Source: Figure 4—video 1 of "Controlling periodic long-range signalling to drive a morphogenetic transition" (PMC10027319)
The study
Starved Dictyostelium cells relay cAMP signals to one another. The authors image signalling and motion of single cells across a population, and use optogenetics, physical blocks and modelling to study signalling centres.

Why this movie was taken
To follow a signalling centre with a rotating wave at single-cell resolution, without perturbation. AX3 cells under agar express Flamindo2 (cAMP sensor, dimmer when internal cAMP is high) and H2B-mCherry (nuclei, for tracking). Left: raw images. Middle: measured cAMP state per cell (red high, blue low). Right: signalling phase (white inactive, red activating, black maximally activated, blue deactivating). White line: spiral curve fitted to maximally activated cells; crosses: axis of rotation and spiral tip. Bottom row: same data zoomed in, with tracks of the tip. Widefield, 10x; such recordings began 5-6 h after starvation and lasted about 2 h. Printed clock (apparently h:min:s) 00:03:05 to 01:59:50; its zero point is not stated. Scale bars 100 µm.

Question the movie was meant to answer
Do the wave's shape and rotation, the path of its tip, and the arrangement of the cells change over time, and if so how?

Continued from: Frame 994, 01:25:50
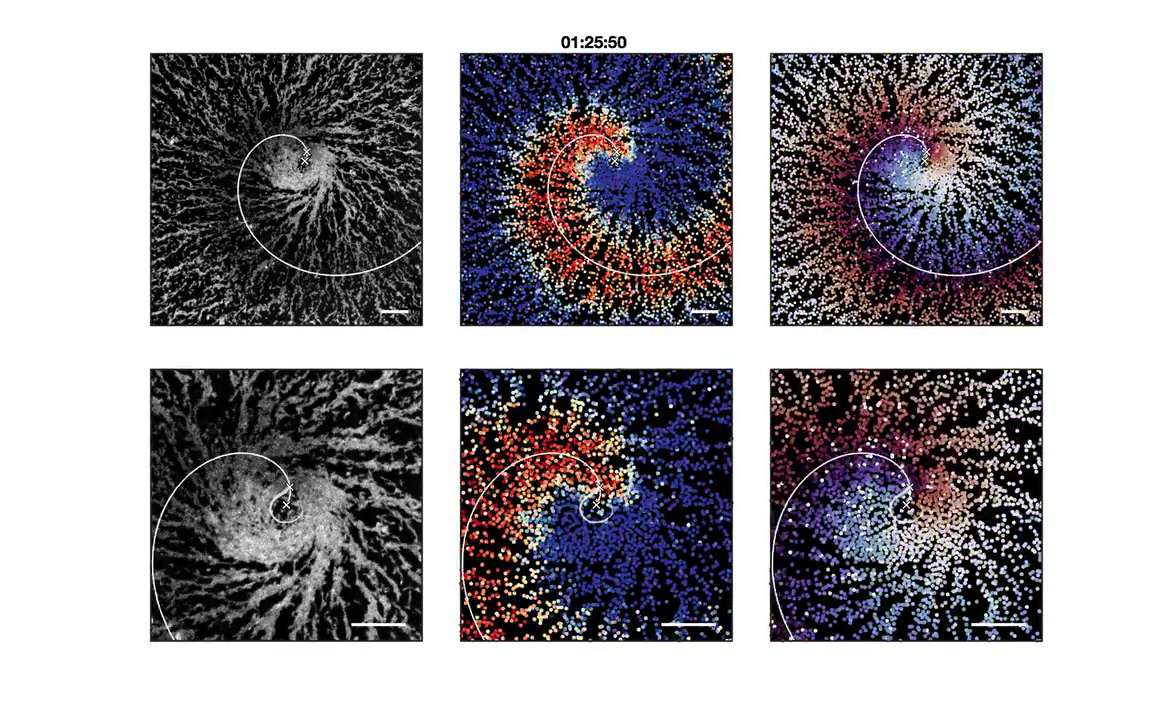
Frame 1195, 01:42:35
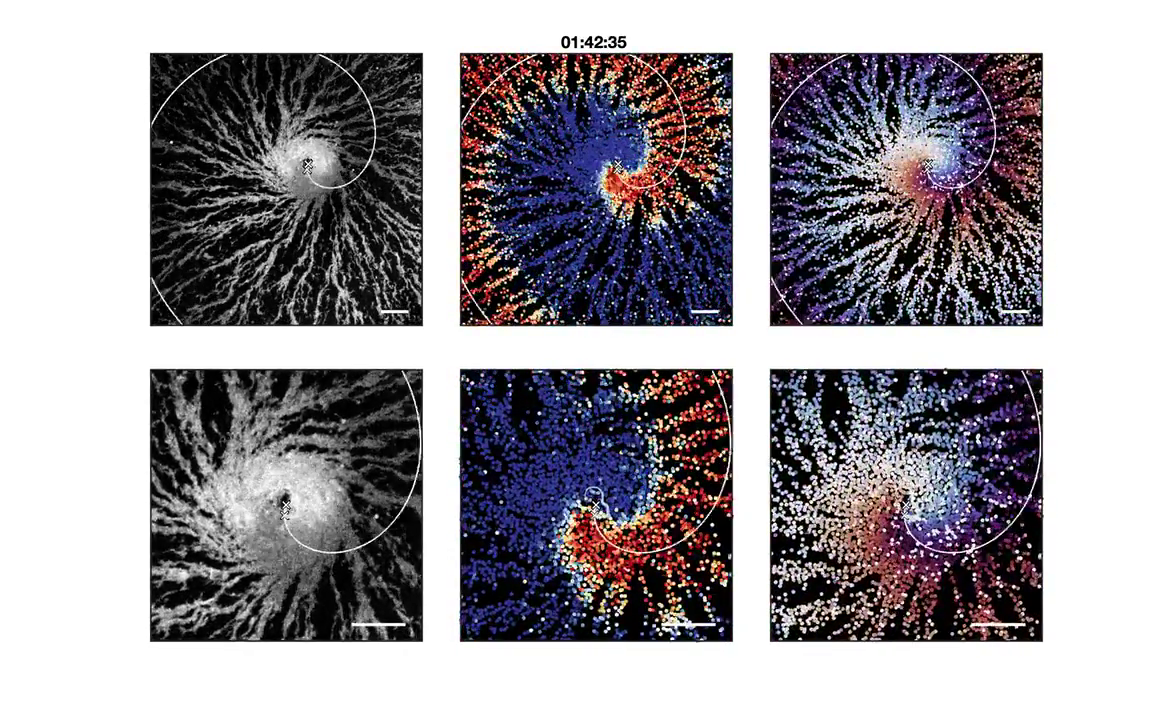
The aggregate has tightened into a ring that carries the wave around a cell-free centre. Cells have packed into a compact mass with a distinct small hole at the axis, sharpening the sparse centre seen earlier. Flamindo2 is brighter there, probably because more cells overlap, and a dimmed sector still sweeps clockwise around the ring as its cells fire in turn, while the cells themselves continue to circle slowly the other way. The wave tip keeps to the inner rim of this ring, about 15–30 µm from the axis compared with 25–35 µm, so contraction continues but is slowing.

The speeding up has stopped for now: one turn stayed between about 3.6 and 3.8 min throughout this interval. The arm has, if anything, unwound slightly, with successive turns about a tenth farther apart. Denser packing alone is therefore not making the wave faster. Each cell's recovery time may now set the limit, since the high phase is still about 1.5 min and the low phase has stopped shortening.

Farther out, cells have merged into fewer, more distinct branching streams with wide gaps. Excitation still crosses these gaps as a continuous arm, presumably through diffusing cAMP.

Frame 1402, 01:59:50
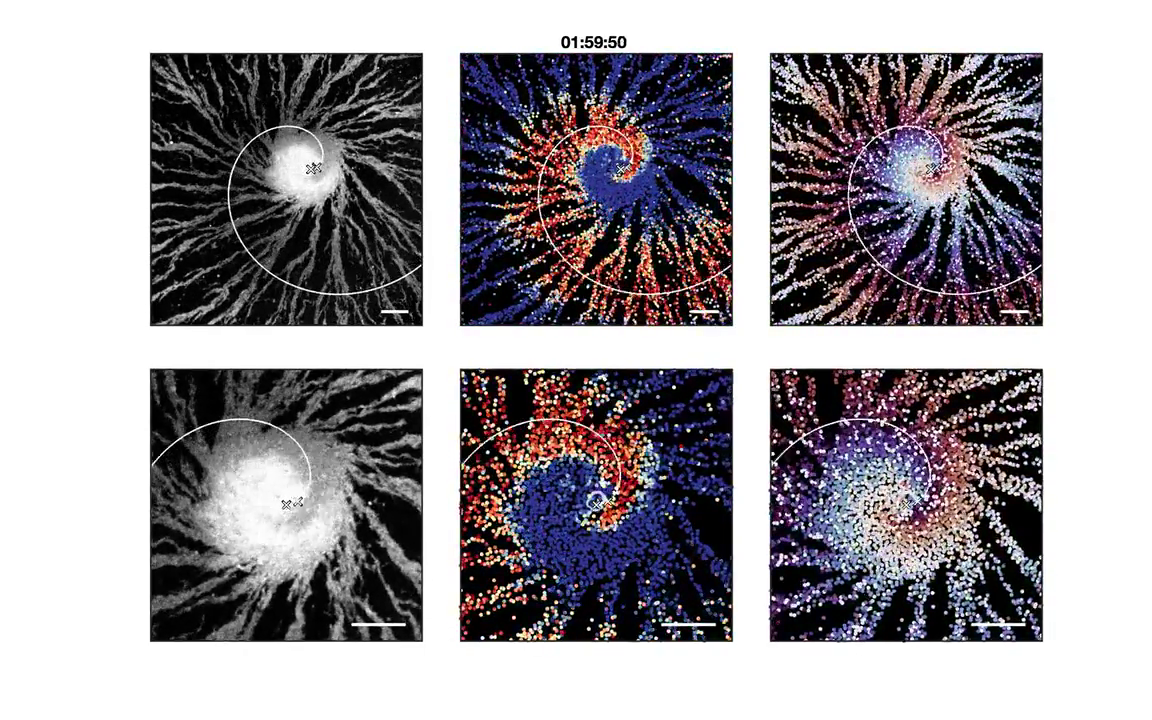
The aggregate has packed into a dense mound that still carries the clockwise wave. The cell-free hole at the axis shrank and was no longer visible by about 01:53. Nuclei now lie across the centre, so cells have probably closed in over it, though overlapping bright cells could mask a small gap. Flamindo2 is brighter as cells pile up, and a dimmed sector still sweeps round as they fire in turn.

Rotation first slowed a little, to about 3.9 min per turn soon after 01:43, and then quickened again in the last ten minutes. A turn now takes about 3.5 min near the axis but still about 3.7 min farther out, so the speeding up is spreading from the centre and the arm is winding up there first. It coincides with the closing of the hole, perhaps because a shorter inner path or stronger relay in the crowded mound lets cells fire again sooner. The tip's loop has tightened only slightly, to about 15–25 µm from the axis.

Outside, thinner, well-separated streams still feed the mound and fire as one arm, and cells in and around the mound still circle against the wave at 2–3 µm/min. Over the movie, a wide, slow spiral in scattered cells became a tight, fast one as they gathered; this correlation fits feedback between signalling and movement but cannot prove it.

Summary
Starved cells relay cAMP as an excitable sheet: each fires in response to its neighbours' cAMP, recovers and fires again, so excitation circulates far faster than cells crawl. From the start (00:03–00:07) a clockwise spiral turned about every 5.5 min around a wide, weakly excited core, through scattered, almost static cells. By 00:27 the period was about 5 min and the tip's loop had begun to shrink, still without clustering. Cells near the axis formed short chains by 00:46 and inward-pointing chains by 01:05, and from about 00:45 they clearly circled the axis anticlockwise, against the wave, at a few µm/min. By 01:26 radial streams fed a dense mass and a turn took about 3.7 min, probably because cells chemotax toward each oncoming front. A compact ring with a small central hole stood out at 01:43, while rotation had stopped quickening. The hole was lost by about 01:53, and at the end a dense mound turned about every 3.5 min at its centre. Crowding probably reinforces the wave, while rising excitability may have started the change.

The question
The movie answers clearly that all of these change. Rotation quickened smoothly from about 5.5 min per turn to about 3.65 by 01:25, slipped back to about 3.9 shortly after 01:43, then quickened to about 3.5 near the axis and 3.7 farther out. In other work the period also falls during aggregation, from about 8 to 2–3 min (PMC6478855). The tip's path shrank from an uneven loop 100–115 µm from the axis (00:06:05) to 65–105 µm (00:27:20), 25–35 µm (01:25:50) and 15–25 µm (01:59:50). The spiral wound much more tightly until about 01:26, then hardly changed except near the axis at the end. Cells went from a scattered sheet to streams, ring and mound, circling against the wave around the centre. Why these changes coincide is answered only partly. Contraction and quickening preceded visible clustering, but one unperturbed aggregate cannot separate movement from developmental change. In the same study's recording with a block at the centre, rotation still quickened from about 5.1 to 3.6 min, so a shrinking core does not seem to be required.

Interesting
1. The wave slowed while its rotation quickened. Measured across the front 200–375 µm from the axis, it held about 250 µm/min until 00:46, fell to about 190 by 01:26 and stayed near 200. Cells firing before full recovery could conduct more slowly. Fairly sure of the slowing, not of its cause. Test: pace cells optogenetically at different intervals and measure front speed.

2. The centre stayed within some tens of micrometres for two hours, while its cell-free hole became visible and then was lost without stopping rotation. The hole may help anchor the wave but seems unnecessary later. Sure of persistence; less sure of closure, because widefield cannot resolve depth. Test: confocal imaging, or ablating cells at the rim.

3. The shorter cycle comes from a shorter low phase. Cells in the arm stay high for about 1.5 min throughout, while the low phase drops from about 4 to about 2 min. Faster recovery from adaptation or faster cAMP clearance could do this, and the movie cannot tell which. Moderately sure, as the states are normalised. Test: give paired optogenetic pulses at different stages to measure the refractory period directly.

